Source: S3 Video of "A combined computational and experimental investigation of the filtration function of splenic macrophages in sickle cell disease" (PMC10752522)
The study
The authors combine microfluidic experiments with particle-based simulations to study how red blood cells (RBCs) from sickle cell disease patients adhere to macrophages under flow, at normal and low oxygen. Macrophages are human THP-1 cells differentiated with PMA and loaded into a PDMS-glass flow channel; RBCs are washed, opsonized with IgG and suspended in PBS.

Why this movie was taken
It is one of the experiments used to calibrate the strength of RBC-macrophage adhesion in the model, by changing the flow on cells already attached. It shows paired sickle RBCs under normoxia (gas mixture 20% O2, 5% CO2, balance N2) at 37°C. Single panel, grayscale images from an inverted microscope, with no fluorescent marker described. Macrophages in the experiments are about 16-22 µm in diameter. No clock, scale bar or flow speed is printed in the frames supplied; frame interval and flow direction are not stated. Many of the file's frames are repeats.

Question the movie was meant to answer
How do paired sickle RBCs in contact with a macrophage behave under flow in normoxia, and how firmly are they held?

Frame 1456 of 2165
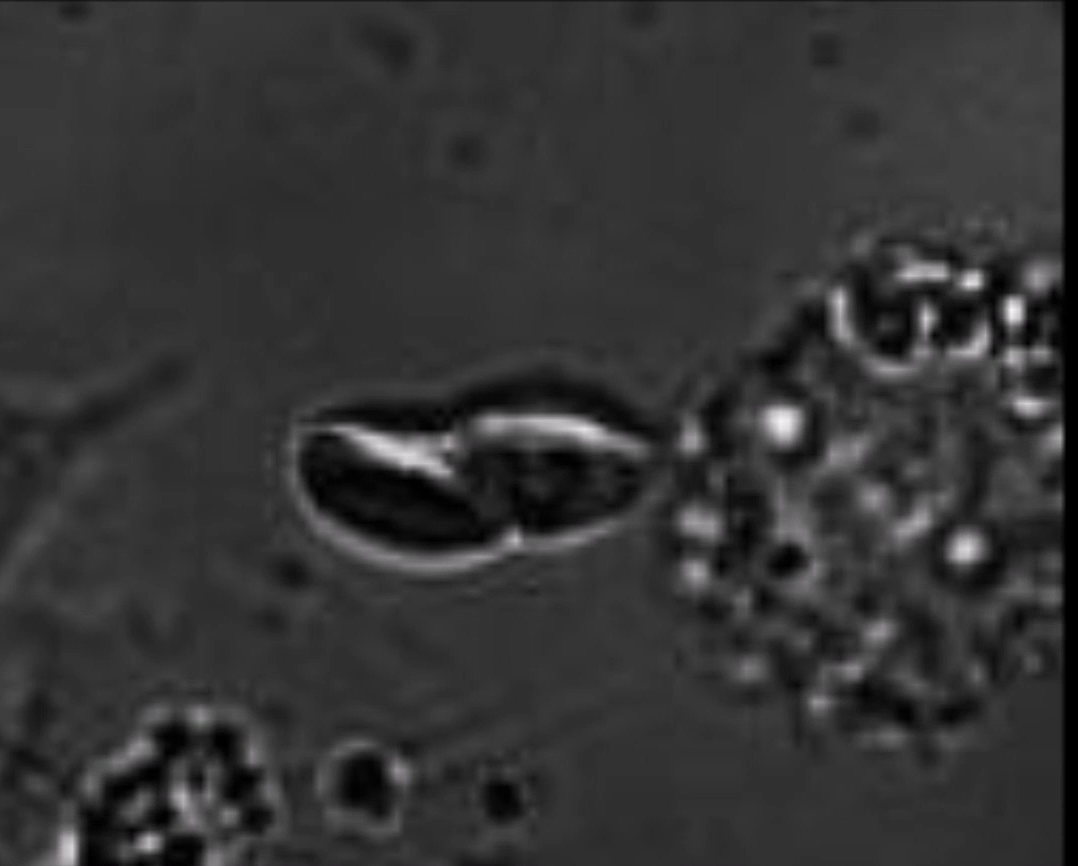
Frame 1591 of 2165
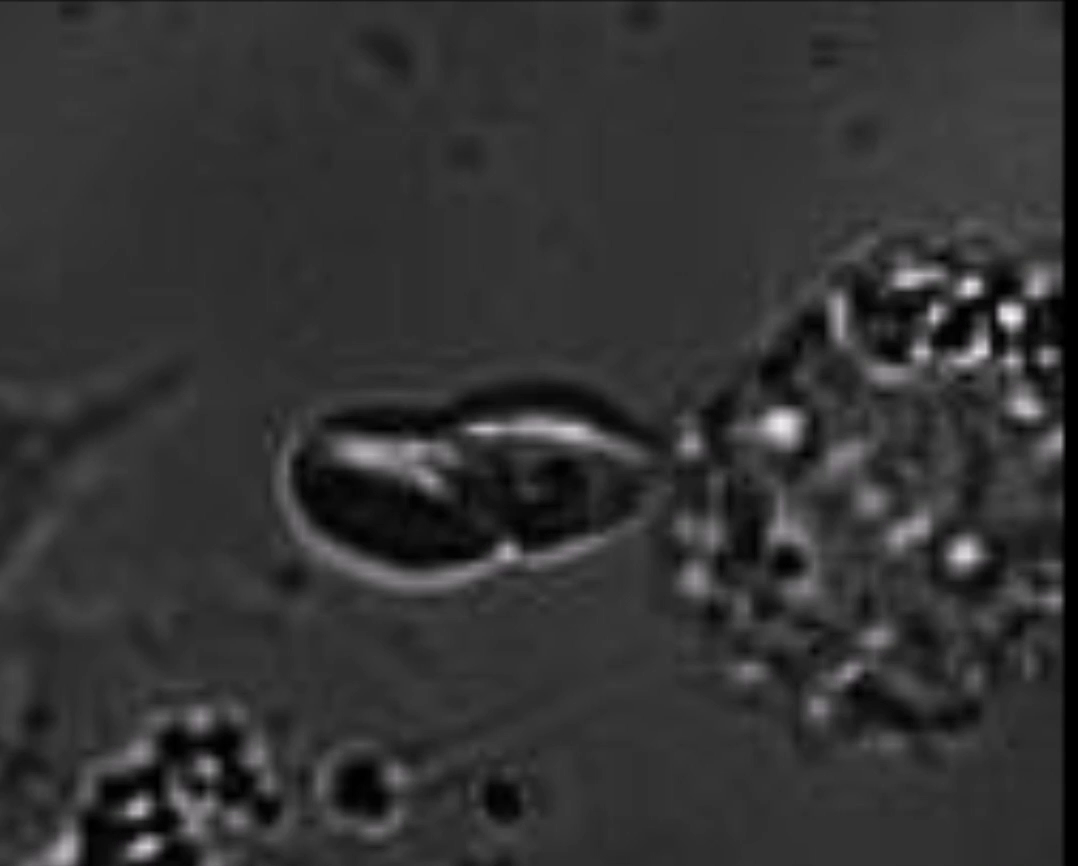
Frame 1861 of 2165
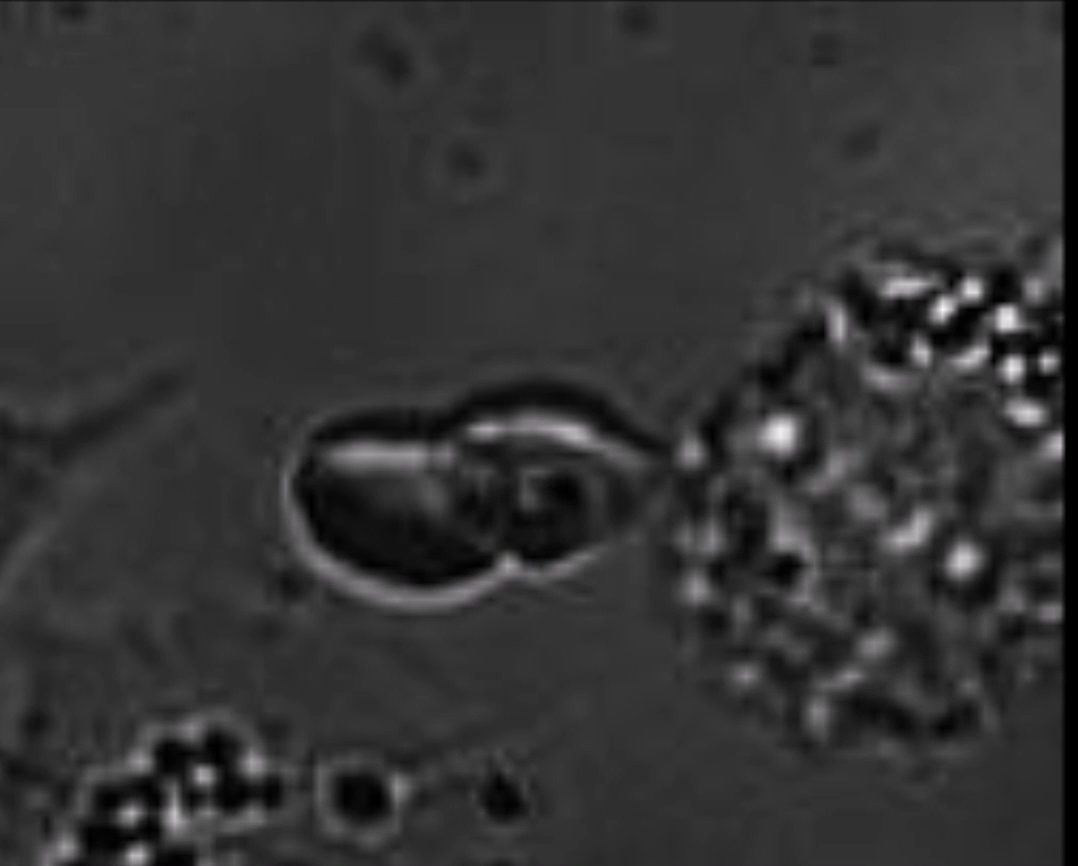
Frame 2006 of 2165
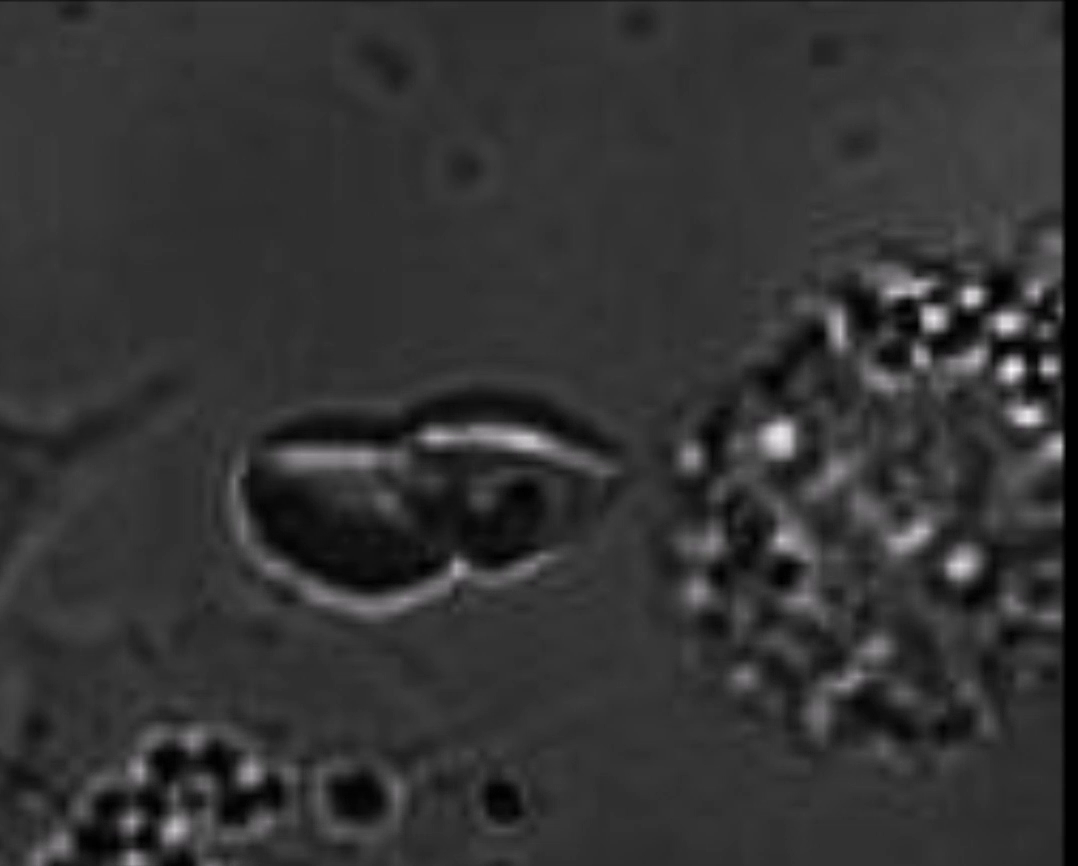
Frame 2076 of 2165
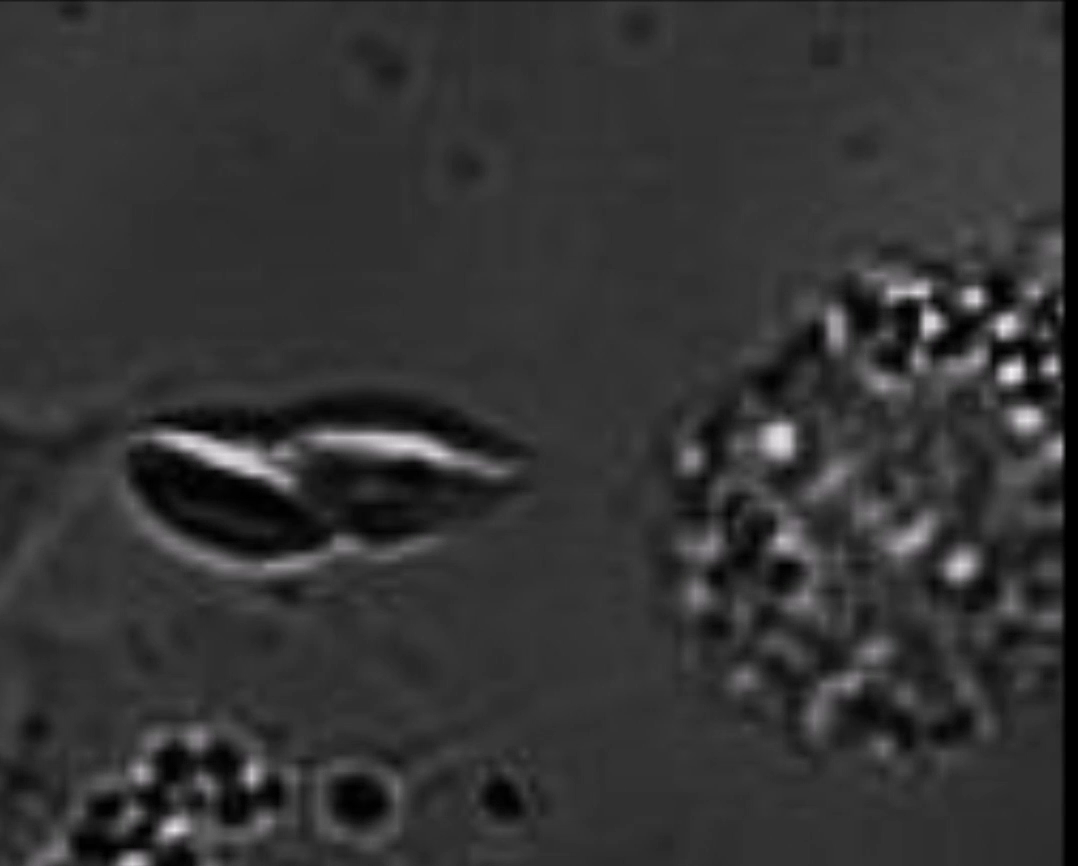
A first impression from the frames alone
Pair width goes narrow, broad, narrow, and the second slip comes in the broad state. Seen: the pair is slim near 1111-1358, broadens by 1729-1914 without drawing back to the macrophage, slips near 1957 while broad, then slims again and regains its slanting ridge at 2076-2099. The late shape closely resembles the earlier slim one, so the change is reversible. Inference: width reports either orientation about a small anchor or the local flow. If it reports flow, the second slip began under reduced or only just rising load, pointing to time-dependent bond loss. If it reports twist, the anchor works as a swivel. A pair moving with steady flow should feel less drag, so late slimming calls for a flow rise or further turning.

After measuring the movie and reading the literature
Tethered red-cell pair turns before flow removes it
In one movie, two joined red cells held on an immune cell go from slim to broad and back while flow pulls on them, start to creep away while broad, and are finally swept off when slim.

The deciding tests could not be run: there is no pump log and no side view. So the cause of the shape cycle is inferred, from one pair.

What is seen is solid. When flow rises, the pair swings from face-on to a slim profile pointing away from the macrophage. Outer-lobe width falls from about 260 px to 168 px at frames 1060-1360, returns to 194-200 px by 1600-1950, then falls to 172 px at 2071-2079 and about 130 px just before loss. The slanting ridge goes with it: 21 degrees, near zero, then 20-23 degrees. Macrophage sharpness is flat and drift one-way, so neither makes the cycle. The second slip starts between 1949 and 1957, while broad. But an earlier shift near 1360 came in the narrow state, and final loss came in the slim state. The broad state is therefore not a general trigger.

What turns? Lobe length changes from 222 to 226-230 px while width rises 15-18%. A stretched cell relaxing should shorten as it broadens. Turning about the long axis fits better, for this step. In the final slimming the pair also lengthens, and lobe length scatters too much to test.

Is width a flow gauge? Streaks still cross the field in the broad window, so flow was on, but in fewer images (27% against 69% when narrow), and rarely during creep and slimming. That leaves a moderate fall in flow possible. It gives no sign of the rise that late slimming would need, but is a weak test: streaks are also absent after the pair is swept out. In S1 one normal cell flips back broad with streaks still passing and is lost from that state; the automatic width there missed the flip. One hypoxic cell in S5 only broadens. The full sequence is in 0 of 2 other experimental movies.

The drag argument does not hold. After slipping, the rear tip crept at 0.5 to 3.2 px per frame, with a pointed end, then the pair vanished within a few frames. It was probably restrained; no strand is resolved.

The paper uses this movie for one number, near 1000 um/s. Its text has no mention of orientation or tethers; Fig S1 and S3 Text show simulated outcomes, and the paired simulation draws a pointed tip without a width cycle. Figs 1 and 3-6 were not opened. The nearest paper opened shows flipping malaria-infected cells. This is a modest new case of a known kind.

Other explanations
1. Width as flow gauge: flow fell before the second slip and rose after it (about 0.25). For: width first collapses at 870-930, as streaks begin; streaks fall from 69% of narrow images to 27% of broad and about 9% of creep and slim images. Against: streaks still cross the field while broad; S1 broadens with flow on (1 of 1 cell); streak counts do not rise in the slim phase (1 of 11). Weak test: counts mix speed, cell supply and contrast, and are 0 of 8 after the pair was swept out.
2. True stretch and recoil at constant orientation (about 0.08 for the narrow-to-broad step). Against: lobe length does not shorten on broadening (222 to 226-230 px). For the final slimming stretch probably contributes (tip-to-tip 392 to 410).
3. Macrophage movement re-orienting the contact (about 0.05 alone): cannot be separated from rolling.
4. Focus or drift (below 0.03): not supported.

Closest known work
Nearest opened: PMC6269544 (passages): malaria-infected red cells flip under flow; discoid shape gives alternating tight and loose contact, and velocity peaks suggest transient detachment. Same: disc orientation under flow is coupled to contact. Differs: infected cells on endothelium, repeated flips. Left as new: one uninfected sickle pair on a macrophage with a broad phase, slip, creep, slimming and loss.
PMC9963977 (passages): companion study; RBCs on macrophages, some detached by faster flow. Passages read contain no orientation analysis.
PMC8767062 (abstract opening only): free healthy and sickle RBCs flip-flop in shear flow; not attached.
PMC3656870 (abstract opening only): membrane tethers on THP-1 cells; relevant only to the inferred tether.

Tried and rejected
First mask merged debris near the left lobe and gave noisy widths; stricter mask and rim-to-ridge distance used. Streaks as velocimeter: they cross the field in one image, so only presence is usable. Automatic S1 width did not show the re-broadening (minor axis 29 before, 28-29 after; major 49 to 59); the mask included macrophage movement, so the S1 flip rests on images and the kymograph. S1 cell leaves in about 5 images (605-615) and appears slimmer at 613-615; no long creep there. Bright-spot notch tracking failed after 2055; the cusp measure also scatters after 2080 (SD 12). S5 upper cell: crude width 76-78 to 115 px (frames 1-3457), mask touches neighbours, view then shifts; weak. S14: viewer refused; contact sheet only. Literature searches for adherent sickle-cell detachment did not return a closer paper.

